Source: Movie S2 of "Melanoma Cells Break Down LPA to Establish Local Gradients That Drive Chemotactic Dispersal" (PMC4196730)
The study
The authors film cultured human melanoma cells in a direct-viewing chamber, in which two wells are joined by a bridge that allows diffusion but not flow, and test what signals guide the cells' migration.

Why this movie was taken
It is part of testing whether contact between cells (contact inhibition of migration) steers them. The cells are WM1158, a line from a metastatic melanoma, with no fluorescent marker; imaging is time-lapse phase contrast. Cells were seeded in one well only. The left side of the image is the reservoir that received cells; the right side is the viewing bridge. The paper does not name the bright vertical band between them. The medium is probably complete medium with 10% serum throughout, as in the related figure; the seeding density of this movie is not stated. Coloured, numbered lines are apparently tracks of individual cells. The file has 51 frames. The caption mentions time stamps and a scale bar, but neither is visible in the frames seen; frame interval and scale are unknown.

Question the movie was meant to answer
How do the cells move over time, and does touching another cell change a cell's direction or not?

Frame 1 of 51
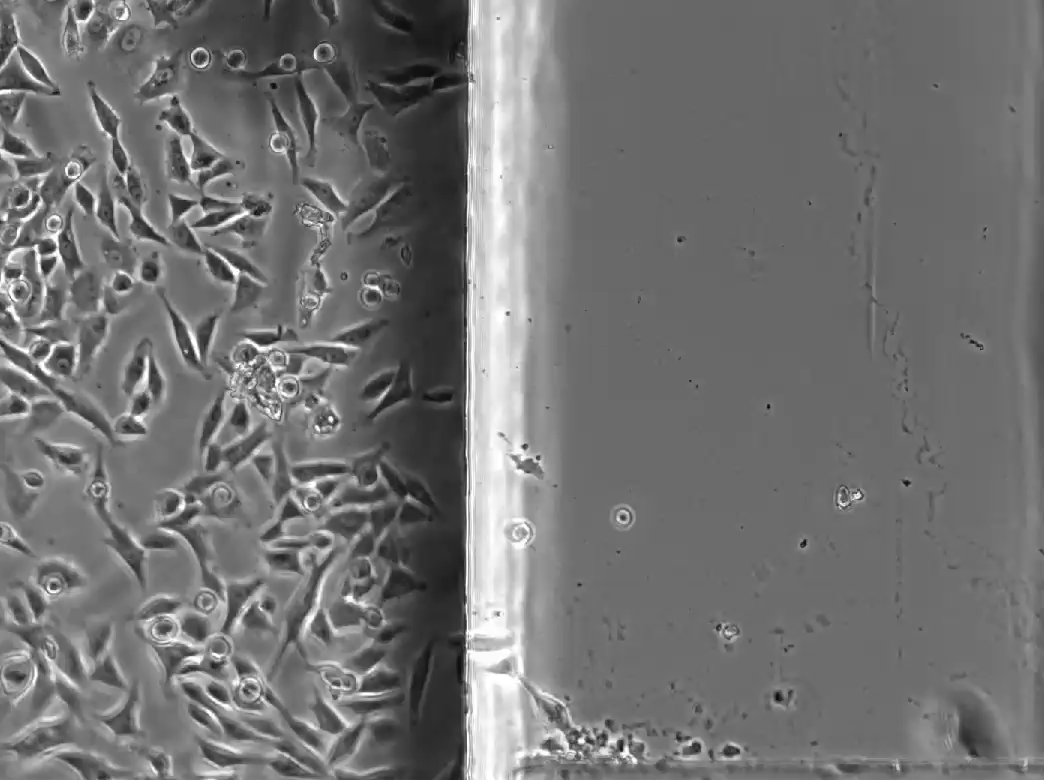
The melanoma cells have already attached and polarised in the seeded well: most are spindle-shaped or triangular, with tapered ends and narrow protrusions typical of a mesenchymal, crawling cell. In such cells generally, actin polymerisation pushes the front forward, integrin adhesions grip the substrate, and myosin contraction pulls up the rear. In contact inhibition of locomotion, known from fibroblasts and neural crest, a cell that touches a neighbour collapses its protrusion there and repolarises away. A crowd with free space on one side would then spread outward, because only edge cells have an unobstructed direction. The alternative is guidance by a diffusible signal, such as an attractant gradient, which contact alone would not create.

The starting arrangement suits that test. Cells are crowded but not confluent, so many touch side to side or tip to tip while bare gaps remain between them. The bridge is almost cell-free, apart from a few round bodies, debris and what are probably one or two elongated cells at its lower corner beside the well. Scattered round, phase-bright cells in the well could be dividing, dying or loosely attached; one frame cannot distinguish these. Nor can it show direction, so whether contacts redirect cells remains open.

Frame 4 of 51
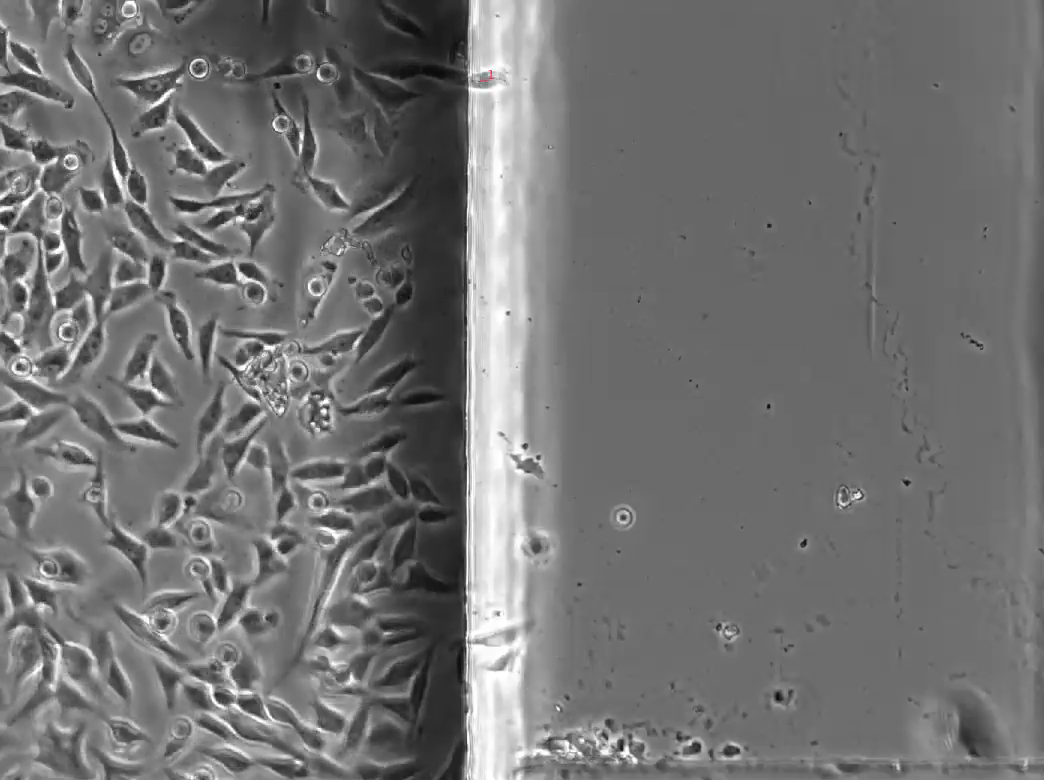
The first tracked melanoma cell has begun to leave the well. At its upper edge, a cell pushes a protrusion onto the bright band by the second frame and advances over successive frames until it is labelled 1. It remains closely aligned with an elongated cell behind it, probably touching. Contact at its rear and open space ahead would fit contact inhibition, but so would an attractant, so this exit cannot separate the two.

At the lower corner, the elongated cell or process reaching into the bridge persists for one more frame, then disappears, probably retracted toward the band, though detachment is possible. Access to bare substrate therefore does not by itself ensure outward progress.

Inside the well, cells change shape and shuffle locally, without obvious collective drift toward the bridge. In the lower well, one branched cell keeps contact with its neighbour throughout, so touching does not always cause prompt separation. That is weak evidence against strong repulsion, from a single pair.

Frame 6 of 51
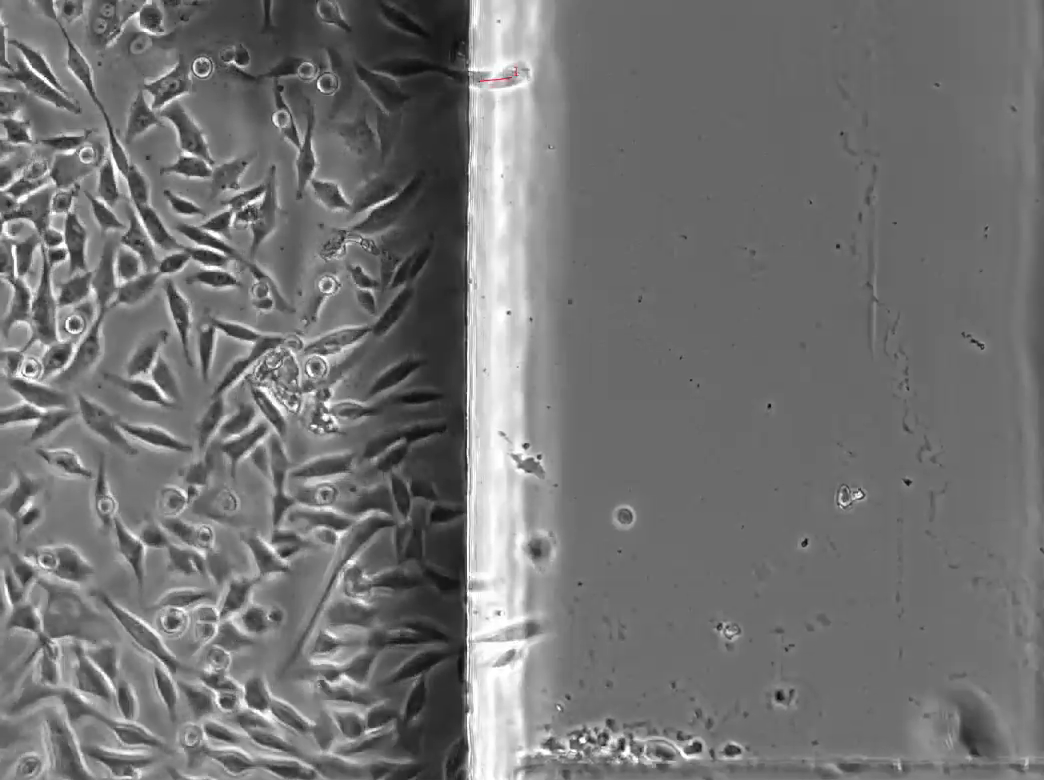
The melanoma cells are starting to leave the well at more than one point. Cell 1 keeps crawling onto the band, its short track pointing almost straight toward the bridge, and the elongated cell behind still reaches the band in line with it. That follower has not visibly turned back, though whether their tips touch is unclear at the bright edge. Lower down, another cell extends its tapered process farther across the band, and a new thin process appears just above it, probably the leading protrusion of a third cell. Exits at separate places suggest that many edge cells can respond, but both contact and an attractant remain possible causes.

Inside the well, cells reshape and shift in mixed directions. A tight trio stays together throughout, adding to the evidence that contact need not drive prompt separation. In the lower well, one round cell becomes two adjoining halves by this frame, probably cytokinesis, so some of the rounded cells seen earlier were likely mitotic rather than dying.

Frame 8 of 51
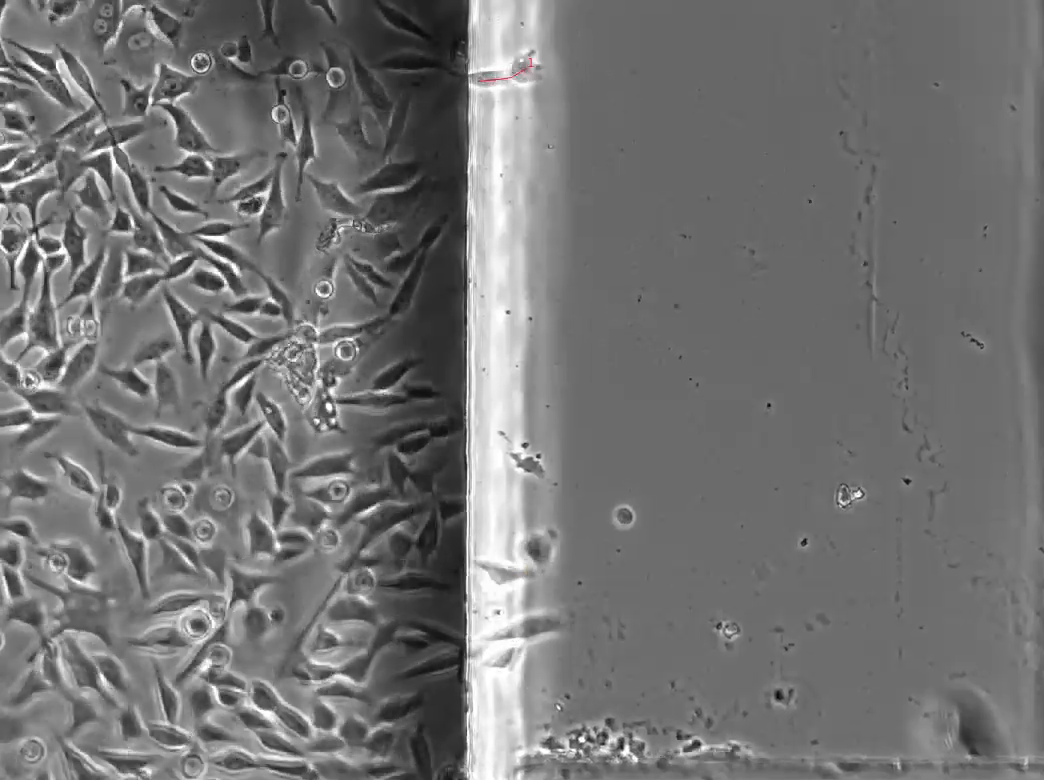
The melanoma cells keep advancing from the well edge at several places. In the lower group, the leading cell pushes its tapered front to the far side of the band. The process above it broadens into a wedge, and the cell below also shows more of its body, as expected when a cell body follows its protrusion. Cell 1 moves on only slightly, its front ruffling and its track bending toward the line of the band. No neighbour lies ahead of it, but a following body has come up close behind its rear. Contact from behind could have helped to turn it, though its own shifting protrusions or the local surface would look the same, and the follower does not recoil.

Inside the well, the tight trio has loosened by this frame: one cell now lies apart while the other two remain close. This late separation could be delayed repulsion or ordinary crawling, and no clear recoil distinguishes them. Toward the back of the well, a rounded cell becomes two adjoining halves, probably another cytokinesis. Division therefore continues to add cells, so growing crowding or depletion of a diffusible cue could both contribute to outward spread.

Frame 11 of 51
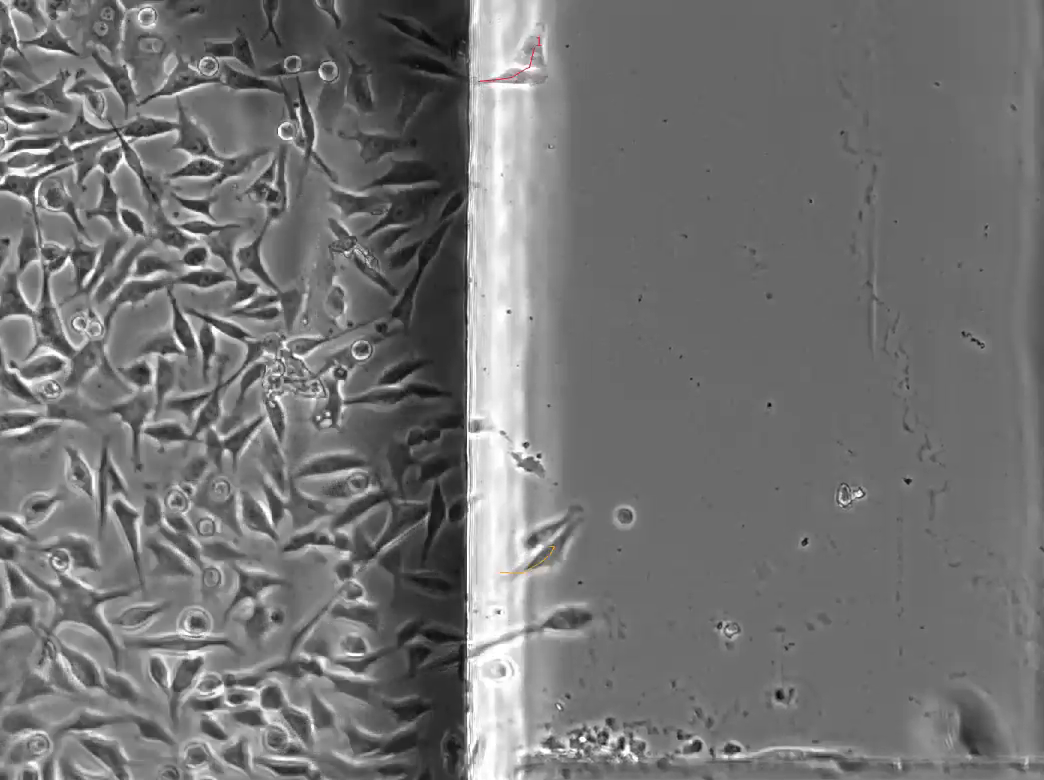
The melanoma cells now cross the band as whole bodies. In the lower group, the leader brings its body onto the bridge while a long tail still reaches back across the band, as in mesenchymal crawling when the front pulls ahead before rear adhesions release. Just above, the wedge-shaped cell, now tracked, comes alongside a compact body already at the band's far side. That body elongates, so it is probably a cell, and the two then point outward together. The tracked cell's path bends into line with its neighbour but does not reverse. Contact may have changed its angle, yet this side-by-side travel argues against strong repulsion here.

Cell 1 swings along the band with no neighbour ahead, while its follower, now plainly a separate cell, advances into the place it left. The front cell turns away and the rear cell keeps coming, so any response to this contact is one-sided. The lowest cell on the band rounds up abruptly by this frame, perhaps entering mitosis, though detachment or death is possible. In the well, one rounded cell flattens, while the dividing pair stays round and paired. Local movements remain mixed in direction.

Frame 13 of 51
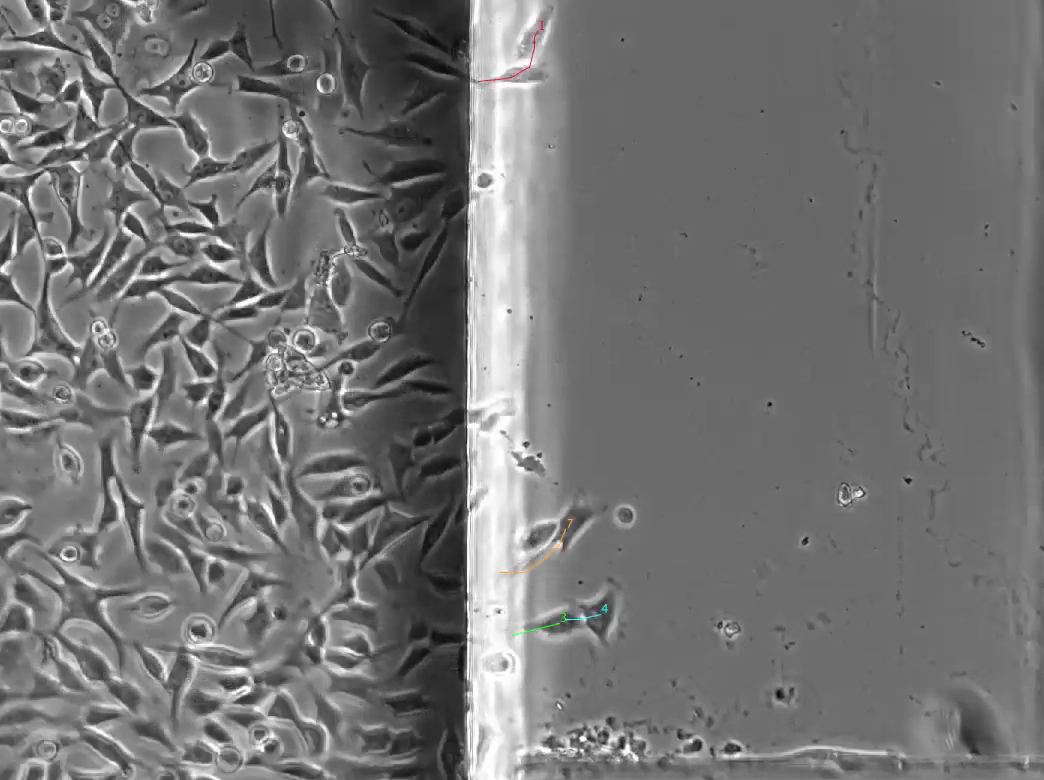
The lead melanoma cell now has a follower close behind it on the bridge, and touching does not turn either one back. Cell 4 widens into a fan facing open substrate, probably an actin-driven lamellipodium. Meanwhile cell 3 leaves the band and closes up against its rear, so the long "tail" I assigned to the leader was probably at least partly this second cell. Contact inhibition could explain why the leader points away, but in its strong form it predicts that the follower should recoil, and cell 3 instead advances toward its neighbour. Persistence or an outward attractant would fit better.

Just above, cell 7 slides past its companion and takes the lead, still heading outward, while the companion stays near the band and becomes more compact. This could be slowed protrusion after contact, but there is no reversal.

Cell 1 stretches along the band and a gap opens behind it, its follower staying put. Farther along the well edge, a rounded cell has just come onto the band. The lowest rounded cell remains round with no visible division.

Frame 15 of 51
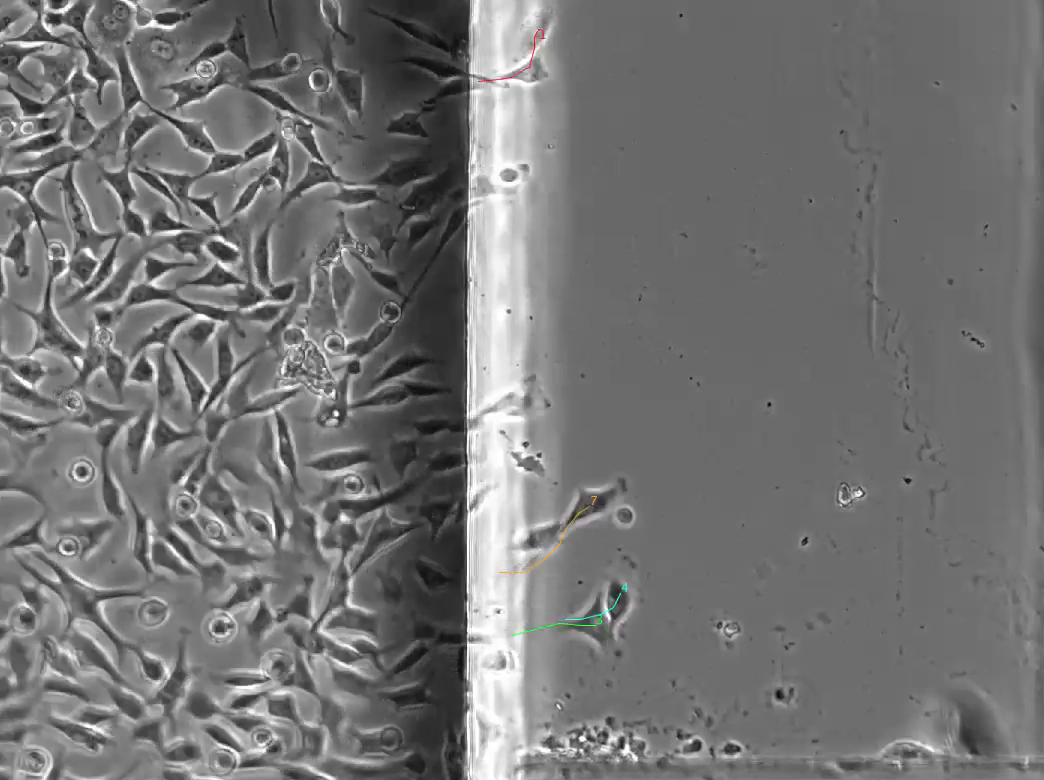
The leading melanoma cell turns, but its follower keeps coming. Cell 3 presses up against the rear of cell 4, then spreads into a broad, wedge-shaped front without recoiling. Cell 4 narrows and swings from heading straight outward to moving more along the band. Contact could have deflected the leader, but a spontaneous shift in its protrusion would look the same. Contact inhibition should also have redirected cell 3, whose track runs nearly straight up to its neighbour.

Cell 7 crawls steadily outward. Its companion, compact before, stretches toward its rear again, so any slowing after contact was brief. Midway along the band, another cell spreads a wedge-shaped front toward the bridge, adding an exit site. Cell 1 makes no headway and its track tip slips back slightly, while the body behind it spreads.

In the well, two oval cells round up, probably entering mitosis, and one rounded pair is reduced to a single round body, probably because one daughter flattened.

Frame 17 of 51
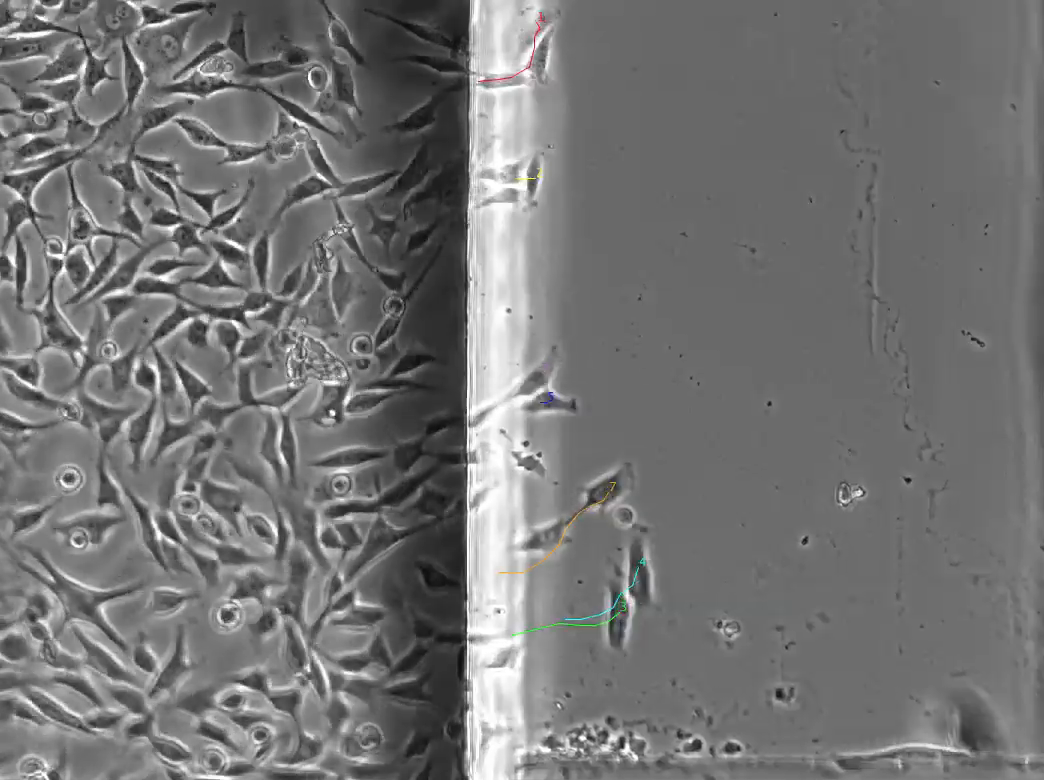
The paired melanoma cells on the bridge turn together rather than apart. Cell 3 draws in its rear, narrows and swings alongside cell 4, so both now lie parallel to the band with overlapping ends. Its track bends toward cell 4, the direction the leader had already taken. Contact may therefore align their axes, perhaps through shared adhesion or local guidance from the surface, but there is no recoil as contact inhibition would predict. Their sideways course also shows that outward guidance, if present, is loose.

More cells exit. The mid-band wedge resolves into two diverging fronts, one tracked as cell 5. If these are two cells, their separation could be mild repulsion. Near the upper band, an oval body spreads into cell 2, with another cell close behind. Cell 1's follower narrows into a spindle and pushes up along cell 1's bridge-facing side, while another cell fills in behind it; neither contact sends it back. Cell 7 crawls on, its companion trailing.

The lowest rounded cell on the band re-spreads, so it was not dying. In the well, at least two round cells flatten into spindles without a visible division, so rounding alone is weak evidence of mitosis.

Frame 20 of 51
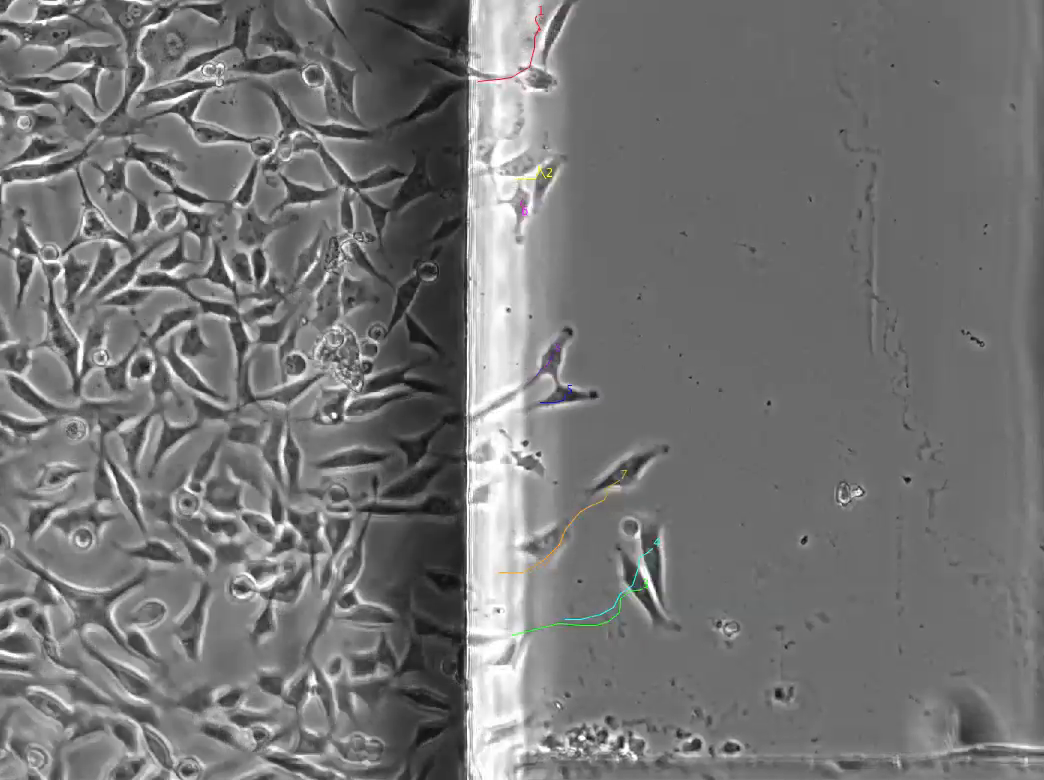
The two lead melanoma cells stay together instead of repelling. Cell 3 slides forward along cell 4's flank until they lie side by side, touching at least at one end, and its track bends outward toward its neighbour. This prolonged contact is further evidence against strong contact inhibition, and adhesion between the cells could help hold them there.

Cell 1 is overtaken by its own follower. The follower, a slim spindle, slides along the bridge-facing side of cell 1 and on beyond it, while cell 1 hardly moves. The cell behind them rounds up briefly and then broadens again. A cell that passes its neighbour so closely shows little sign of being turned back by it.

Other groups look more ambiguous. At mid-band, cell 5 and its now separately tracked partner stretch their fronts apart while their bases stay joined, one pointing outward and the other along the band. Cell 6 emerges beside cell 2 and heads along the band as cell 2 spreads outward. Mild repulsion could cause such divergence, but so could independent polarisation. Cell 7 keeps a narrow front pointing outward, clear of its lagging companion, so contact is not needed to sustain its course.

In the well, a round cell flattens without dividing, so rounding there is not always mitotic.

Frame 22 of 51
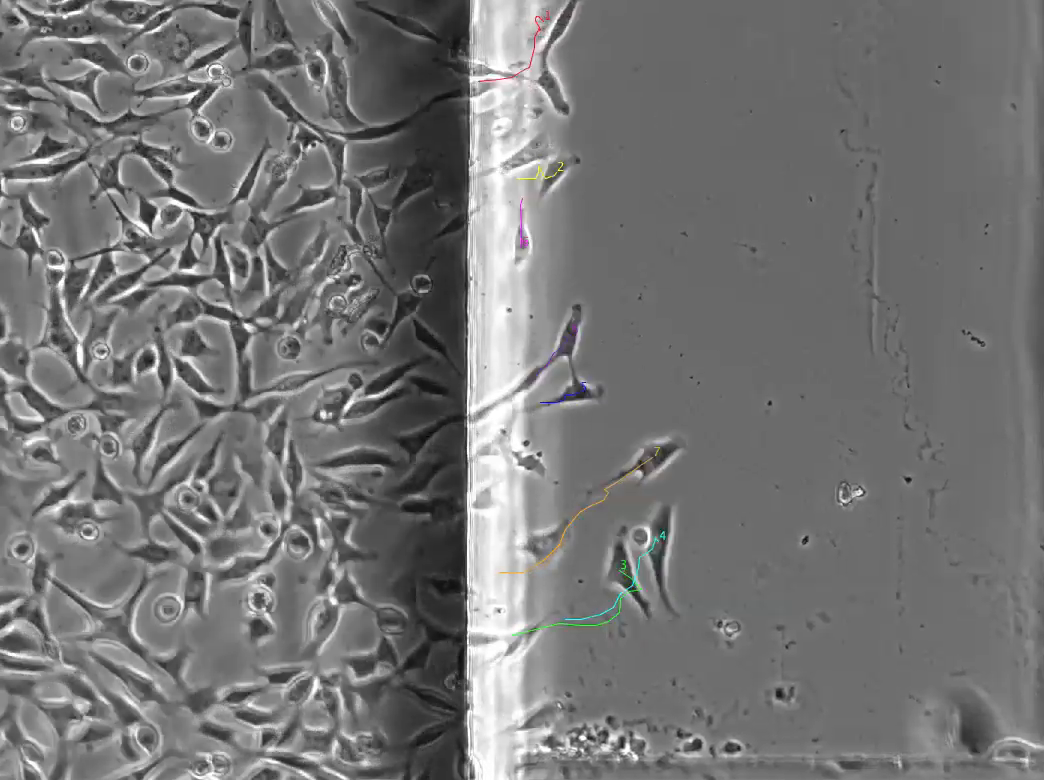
The leading pair of melanoma cells now comes apart, the clearest candidate so far for contact-induced redirection. Cell 4 shifts slightly outward while cell 3 draws up its lower end and slips back toward the well, so its track reverses and a gap opens between their flanks. Contact inhibition could do this, but the separation follows many frames of contact. Weakening adhesion or ordinary repolarisation would look the same, and the opposite moves from one pair settle little.

Cell 5 and its partner also pull apart, yet a thin strand still joins them, probably a stretched process or retraction fibre held by adhesion. Cell 6 clears cell 2 and continues along the band. The compact cell beside cell 1 re-elongates toward open substrate, pointing away from the spindle that passed cell 1, yet the rears of these two stay close together. Separation of fronts with rears still close could be mild repulsion or independent polarisation. Cell 1 itself hardly moves. Cell 7 keeps crawling outward with a broader front and no neighbour ahead.

In the well, an oval cell rounds up, possibly for mitosis, without obvious collective drift toward the bridge.

